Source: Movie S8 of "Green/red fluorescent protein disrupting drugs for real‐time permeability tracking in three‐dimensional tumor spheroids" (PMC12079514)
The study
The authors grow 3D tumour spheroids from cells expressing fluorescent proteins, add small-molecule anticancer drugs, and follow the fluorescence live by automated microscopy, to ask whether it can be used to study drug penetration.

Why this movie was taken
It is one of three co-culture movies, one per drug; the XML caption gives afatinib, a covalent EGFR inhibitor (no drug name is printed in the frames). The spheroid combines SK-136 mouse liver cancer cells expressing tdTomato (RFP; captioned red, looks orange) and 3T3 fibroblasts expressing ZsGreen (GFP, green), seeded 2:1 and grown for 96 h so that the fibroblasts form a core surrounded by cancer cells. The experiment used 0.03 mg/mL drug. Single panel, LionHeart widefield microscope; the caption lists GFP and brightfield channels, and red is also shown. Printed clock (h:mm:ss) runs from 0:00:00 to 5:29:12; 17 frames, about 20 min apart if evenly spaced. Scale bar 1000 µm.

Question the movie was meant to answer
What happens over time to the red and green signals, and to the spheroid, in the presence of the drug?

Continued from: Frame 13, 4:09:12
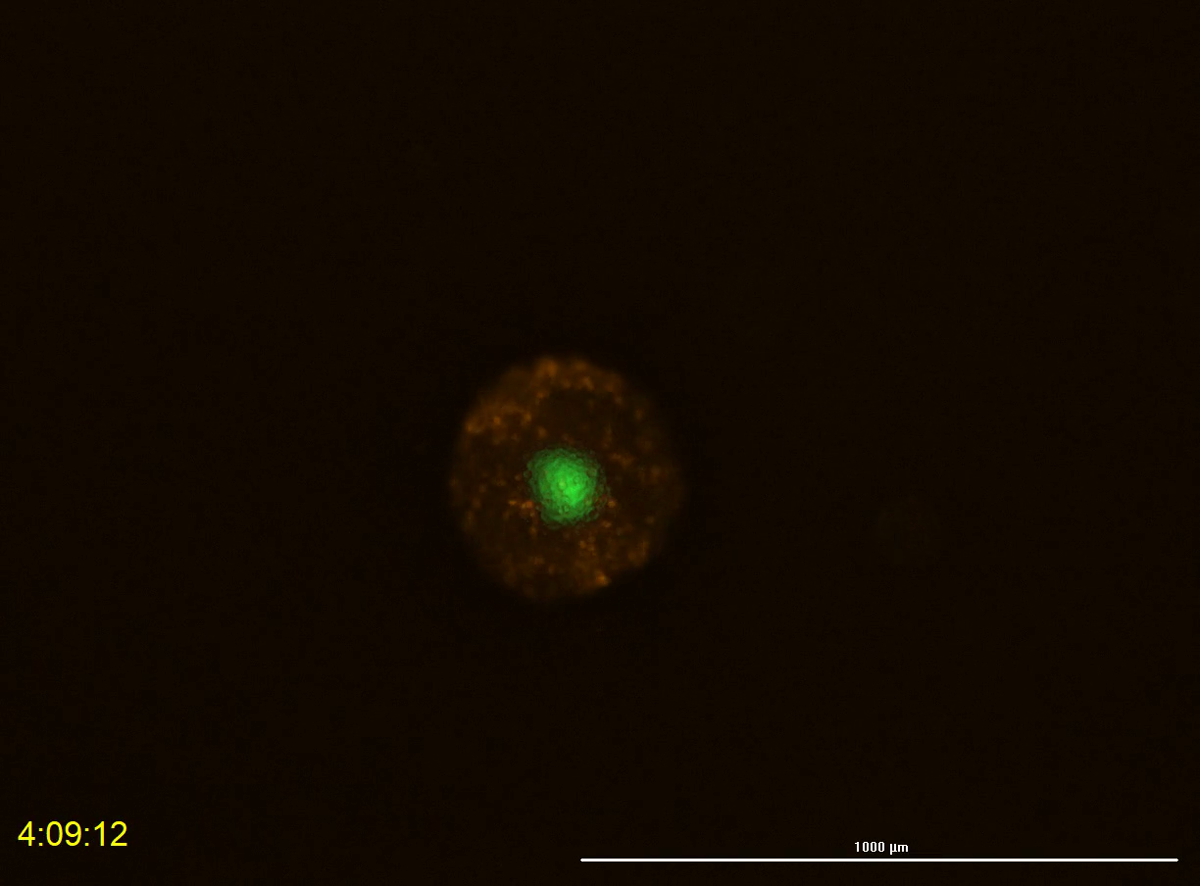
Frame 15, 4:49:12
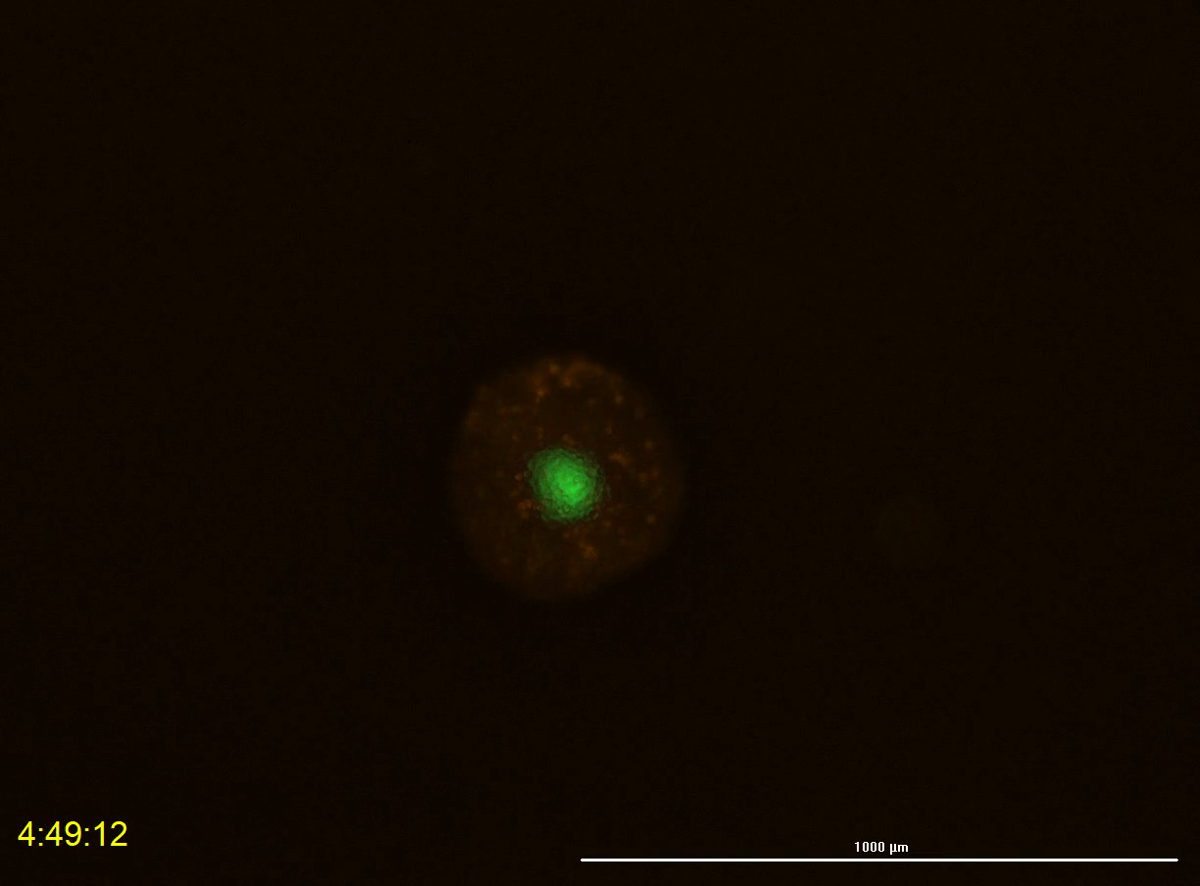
The cancer shell is now failing widely, and from the margin inward rather than around the core. The lower margin loses most of its tdTomato by 4:29, including the spot that had recently brightened, perhaps a cell rounding before it ruptured. The brighter flank holds on, then fades sharply by 4:49. Bright spots at the margin fall to about half their number, while nearly all of those beside the core remain, although the brightest have dimmed. The loss is still patchy, so it is not a clean front. It suggests that many cancer cells, probably exposed to drug for hours, reach membrane failure at similar times, with those touching the fibroblasts among the last.

A faint, even haze remains with scattered cell-sized spots, which could be survivors, reporter trapped between dead cells, or autofluorescence. The margin looks smoother, probably because its surface cells no longer stand out.

The fibroblast core dims by nearly a fifth, continuing its decline, but stays about 125 µm wide with distinct rounded cells, so a general focus loss cannot explain the shell's collapse. The spheroid's outline persists, so dying cells probably remain in place.

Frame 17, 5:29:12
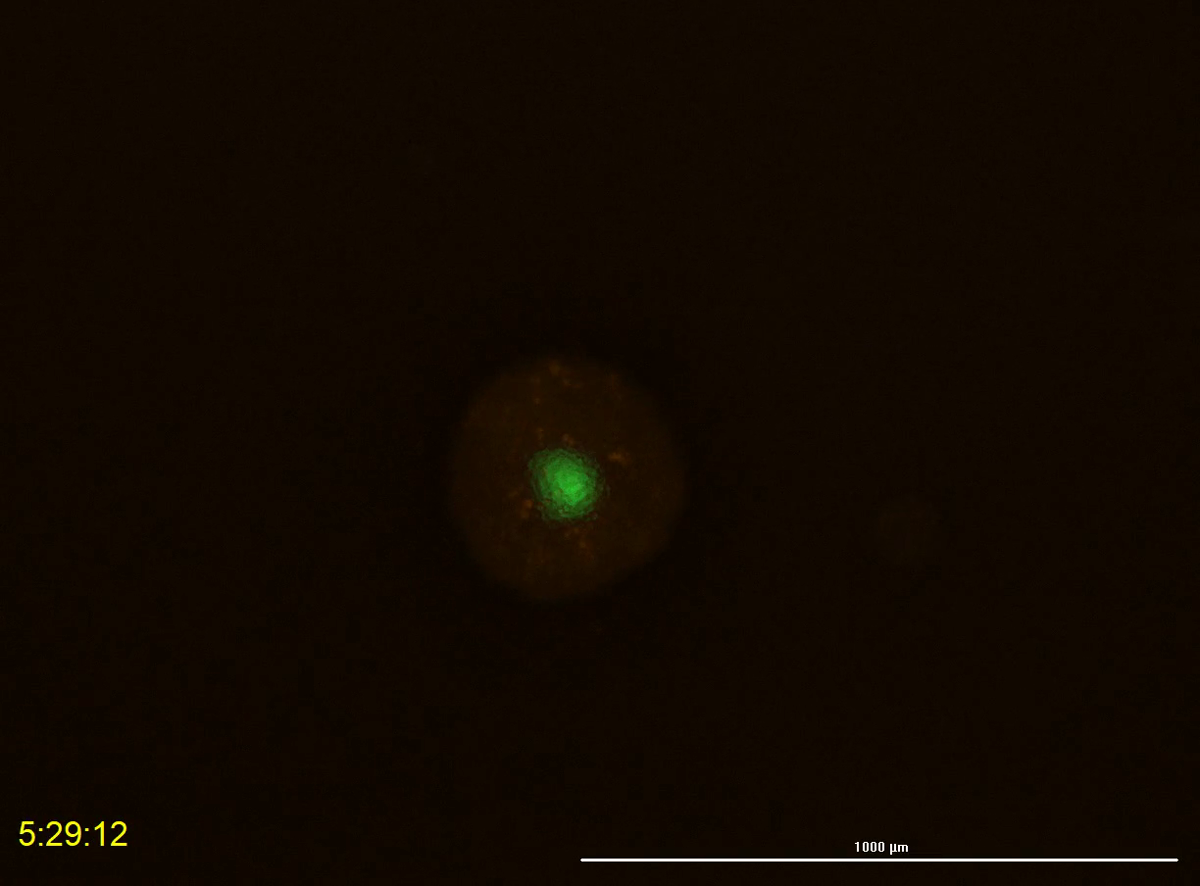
The cancer shell is nearing the end of its tdTomato loss, down to about an eighth of its early level. Over two 20-minute steps, cell-sized spots along the upper margin and brighter flank fade and mostly disappear, while about half of those beside the core hold on. These last losses run roughly outside-in, but because the zone around the core dimmed early, the whole course still looks more like cells failing at different times than one advancing front.

The smooth, even haze left behind is probably not healthy cells. The faint disc where the loose cluster lay is slightly brighter than at 4:49, in both reporter channels. Leftover tdTomato should only fade, so autofluorescence of dying cells, or a fluorescent drug collecting in them, may contribute to the haze in the shell too.

The fibroblasts dim by about another seventh, leaving a little over half the ZsGreen held until 3:09, yet their rounded cells remain distinct in a core about 120 µm wide. Most therefore still retain some reporter after 5.5 hours, but the movie cannot say whether they are shielded by the shell, tolerate the drug better, or hold a slower-leaking reporter. The spheroid's outline and size persist, so reporter loss has outpaced any breakup. Without an untreated spheroid here, bleaching's share remains unknown.

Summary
The system is a layered microtumour: tdTomato-expressing SK-136 cancer cells surround a ZsGreen-expressing fibroblast core, so drug from the medium must cross the shell first. Intact cells retain both reporters, making abrupt loss a possible, though not specific, sign of membrane failure.

The spheroid probably turned by 0:29 and looked briefly compact and bright. Both companion spheroids did the same under other drugs, so this is probably a dosing or focus effect. Total tdTomato barely changed until about 1:09. It then fell to half by about 3:09 and an eighth by 5:29, first clearly in loose clusters and around the core. The margin faded more slowly until 3:29, then overtook it: the last losses ran inward, leaving a few cells beside the core and at the upper margin. Single cells faded at different times, and one at the core's edge vanished between 3:49 and 4:09.

The fibroblasts held their ZsGreen until about 3:09, then lost a little under half of it by 5:29 while keeping distinct, rounded outlines. The spheroid stayed near 400 µm, though shell landmarks drifted about 5% apart between 1:29 and 3:29, perhaps slow swelling. Its cells or matrix still held together.

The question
In the captioned presence of afatinib, tdTomato falls almost to background, ZsGreen falls later and only partly, and the spheroid keeps its size. The movie answers that descriptive question clearly: compare 0:49, 2:49, 4:09 and 5:29, which follow the apparent turn.

It only partly answers what causes the changes. Uneven, sometimes abrupt tdTomato loss fits cancer cell death. A delay before the loss, and half-loss at about 2:00 with osimertinib, 2:20 with neratinib and 3:09 here on the same time schedule, make bleaching alone unlikely, although exposures are not stated. No death marker or untreated spheroid is shown, so quenching and off-target toxicity remain possible. Penetration is not resolved: there is no steady outside-in front, and persistent ZsGreen cannot distinguish shielding, drug tolerance or slower reporter leakage.

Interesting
First, the order of loss reversed. Cancer cells near the core dimmed before much of the margin (2:49, 3:29), yet a few beside it outlasted the margin (4:49, 5:29). Inner stress may sensitise most cells while fibroblast contact protects some. Confidence is moderate in the order but low in the cause, because depth and labelling vary. Optical sections with hypoxia and death markers, with and without fibroblasts, would test this.

Second, ZsGreen decline began about two hours after tdTomato decline. Tolerance, shielding and reporter stability all remain plausible. In the osimertinib companion the same fibroblast core fell to roughly a fifth of its early signal, so neither the cells nor the reporter are fixed in resisting loss. Confidence is moderate in the delay and low in its cause. Swapping reporters between cell types and dosing fibroblast-only spheroids would separate these.

Third, a smooth signal seems to build up after tdTomato is gone. The loose cluster lost its cells one by one, then a faint disc in its place brightened from about 3:09 to 5:29 in both reporter channels; the osimertinib shell also brightened late in the tdTomato channel. Residual reporter should not rise. Dying-cell autofluorescence or drug signal could, and another kinase inhibitor, nintedanib, is fluorescent inside cells (PMC5590147). Confidence is moderate that the rise is real and low in its source. Drug-treated unlabelled spheroids, spectral imaging and a membrane-impermeant dye would distinguish these.

